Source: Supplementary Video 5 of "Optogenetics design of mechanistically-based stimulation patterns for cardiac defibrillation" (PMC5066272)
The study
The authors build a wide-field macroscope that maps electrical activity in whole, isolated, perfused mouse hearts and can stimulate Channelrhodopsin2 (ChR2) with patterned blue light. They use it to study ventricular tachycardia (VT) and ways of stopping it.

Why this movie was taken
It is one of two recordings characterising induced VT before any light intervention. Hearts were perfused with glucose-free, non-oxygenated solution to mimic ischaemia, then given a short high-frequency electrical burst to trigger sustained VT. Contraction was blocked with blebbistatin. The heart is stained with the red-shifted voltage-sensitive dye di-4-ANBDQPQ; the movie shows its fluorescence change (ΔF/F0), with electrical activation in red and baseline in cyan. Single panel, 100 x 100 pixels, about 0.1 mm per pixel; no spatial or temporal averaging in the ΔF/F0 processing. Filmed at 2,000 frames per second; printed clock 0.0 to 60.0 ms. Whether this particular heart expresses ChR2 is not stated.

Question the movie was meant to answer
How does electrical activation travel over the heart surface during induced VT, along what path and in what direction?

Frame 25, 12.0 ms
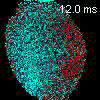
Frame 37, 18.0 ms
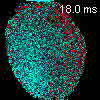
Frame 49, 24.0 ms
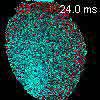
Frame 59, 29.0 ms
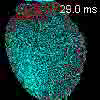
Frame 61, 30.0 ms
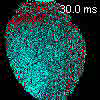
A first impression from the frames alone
A central strip stays near baseline while activation passes it on three sides at different times. Seen: the central strip changes little while strong signal stops beside it on the first wall (about 10-13 ms), passes its basal end (about 30-34 ms) and borders it on the opposite wall (about 37-44 ms). Known: transient refractoriness fades, and gap-junction current should then invade excitable muscle; a rotating-wave core can instead stay weakly depolarised because it is approached from all sides. Inference: one brief refractory line explains three failed invasions poorly. A rotating-wave core, poorly coupled or injured muscle, an anatomical groove, or weak optical sensitivity all remain possible. It matters because a fixed barrier and a functional core would respond differently to a light pattern placed across this line.

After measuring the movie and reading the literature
Quiet centre of a circulating heartbeat wave
During a racing rhythm in a mouse heart, the electrical wave circles the ventricle and leaves a strip in the middle almost quiet, which the authors had already measured and attributed to the core of a spiral wave.

The cause of the quiet strip cannot be settled from this movie. It holds about one cycle of one heart, and I found no recording identified as the same heart before tachycardia, under pacing, or after reoxygenation.

What is seen is clear. One wave runs round the visible ventricle: up the right wall by about 12 ms, across the base at 25-32 ms, down the left wall until about 51 ms, then across the apex at 52-58 ms, with the right apex starting to rise again by 60 ms. The first reader saw the strip passed on three sides; it is passed on four. The loop appears to close in about 60 ms, in line with the paper's mean rate of 16.9 Hz, though the second right-apex peak lies outside the clip.

The central strip is 2-3 mm wide, with about one third of the ring's amplitude. It survives in keyframes. A low zone circled by a wave also appears in the other tachycardia movie, with opposite rotation and off-centre, so in 2 of 2 tachycardia movies; a fixed-centre ratio alone had missed it (0.85). The loss is absent in 4 of 4 non-tachycardia movies (0.86-1.22).

The strip is quiet, not silent. Its upper half rises by 17.0 and 17.5 units near each wall's firing, but the comparison window is also slightly raised (+4.0), and mid-strip the later rise is not significant in the same window. The strip lags its wall in 3 of 4 comparisons, by 2.8-5.1 ms, which favours spread of current; the fourth shows no lag, as scattered light would give.

The reader listed several causes. A mainly functional core is best supported (about 70%); a fixed injured patch remains possible (about 18%).

The source paper already reports this. It says the centre showed no electrical activity 'due to the spiral wave core properties', draws Fig. 2c from this video, plots the centre trace (Fig. 2e) and quantifies it in six hearts (Fig. 2f). My SD ratio of 0.34 matches its 0.005 to 0.014. Figs 1, 3 and 4 do not add a core measurement. Two small qualifications are left: the centre is weakly active, as Fig. 2e also shows, and Figure S2, cited for the silent centre, has no central trace. The finding is sound but known, so I score it low.

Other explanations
1. Fixed barrier, or ischaemic or poorly coupled muscle (about 18%). For: glucose-free, non-oxygenated perfusion; one cycle only; no control of this heart. Against: low zones in 2 of 2 VT movies with opposite rotation and centre loss in 6 hearts suit a functional core better; not excluded.
2. Weak optical sensitivity or scattered light alone (about 9%). For: on the upper second wall the strip does not lag (-1.1 ms, CI -1.6 to 1.0), as blur would give. Against: lags of 2.8 (2.1-3.3) and 5.1 (4.1-6.0) ms from the first wall and 3.7 (2.9-4.1) ms in the mid second wall, 3 of 4 comparisons; normal centre amplitude in 4 of 4 non-VT movies; the F0 image shows dye in the centre. Scattered light may still add to the small deflections.
3. Compression or colour artefact (about 2%). Against: keyframes, no upper saturation.
4. A single brief refractory line (about 1%). Against: no full upstroke in the strip as waves border it at about 12, 30 and 40 ms.

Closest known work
PMC5066272 (source, opened): same recording, same finding, same explanation. Left over: the centre is weakly active rather than inactive. PMC10729946 (opened in passages): voltage measured on a line through a simulated mouse spiral core, plus intact mouse-heart imaging; it treats core growth under light, and its core is 0.3 mm across. PMC8490461 (opened in passages): panoramic mouse mapping; no core measurement in the passages read. PMC6195347, PMC7840178 (abstracts only): light control of spiral waves. Weakly depolarised cores and double potentials at lines of functional block are established knowledge; my searches did not return those older papers.

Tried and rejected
Compression or dropped inter-frame changes (rejected with keyframes). Upper colour saturation and repeated frames (rejected). General low sensitivity at the field centre (rejected with 4 of 4 non-VT movies). Fixed-centre ratio in Video 4 (0.85) missed an off-centre low zone; a location-free map found it. Lag as a test of current spread against scatter: 3 of 4 comparisons lag, 1 does not, so scatter is not fully excluded. Phase-singularity analysis not attempted: about one cycle only.

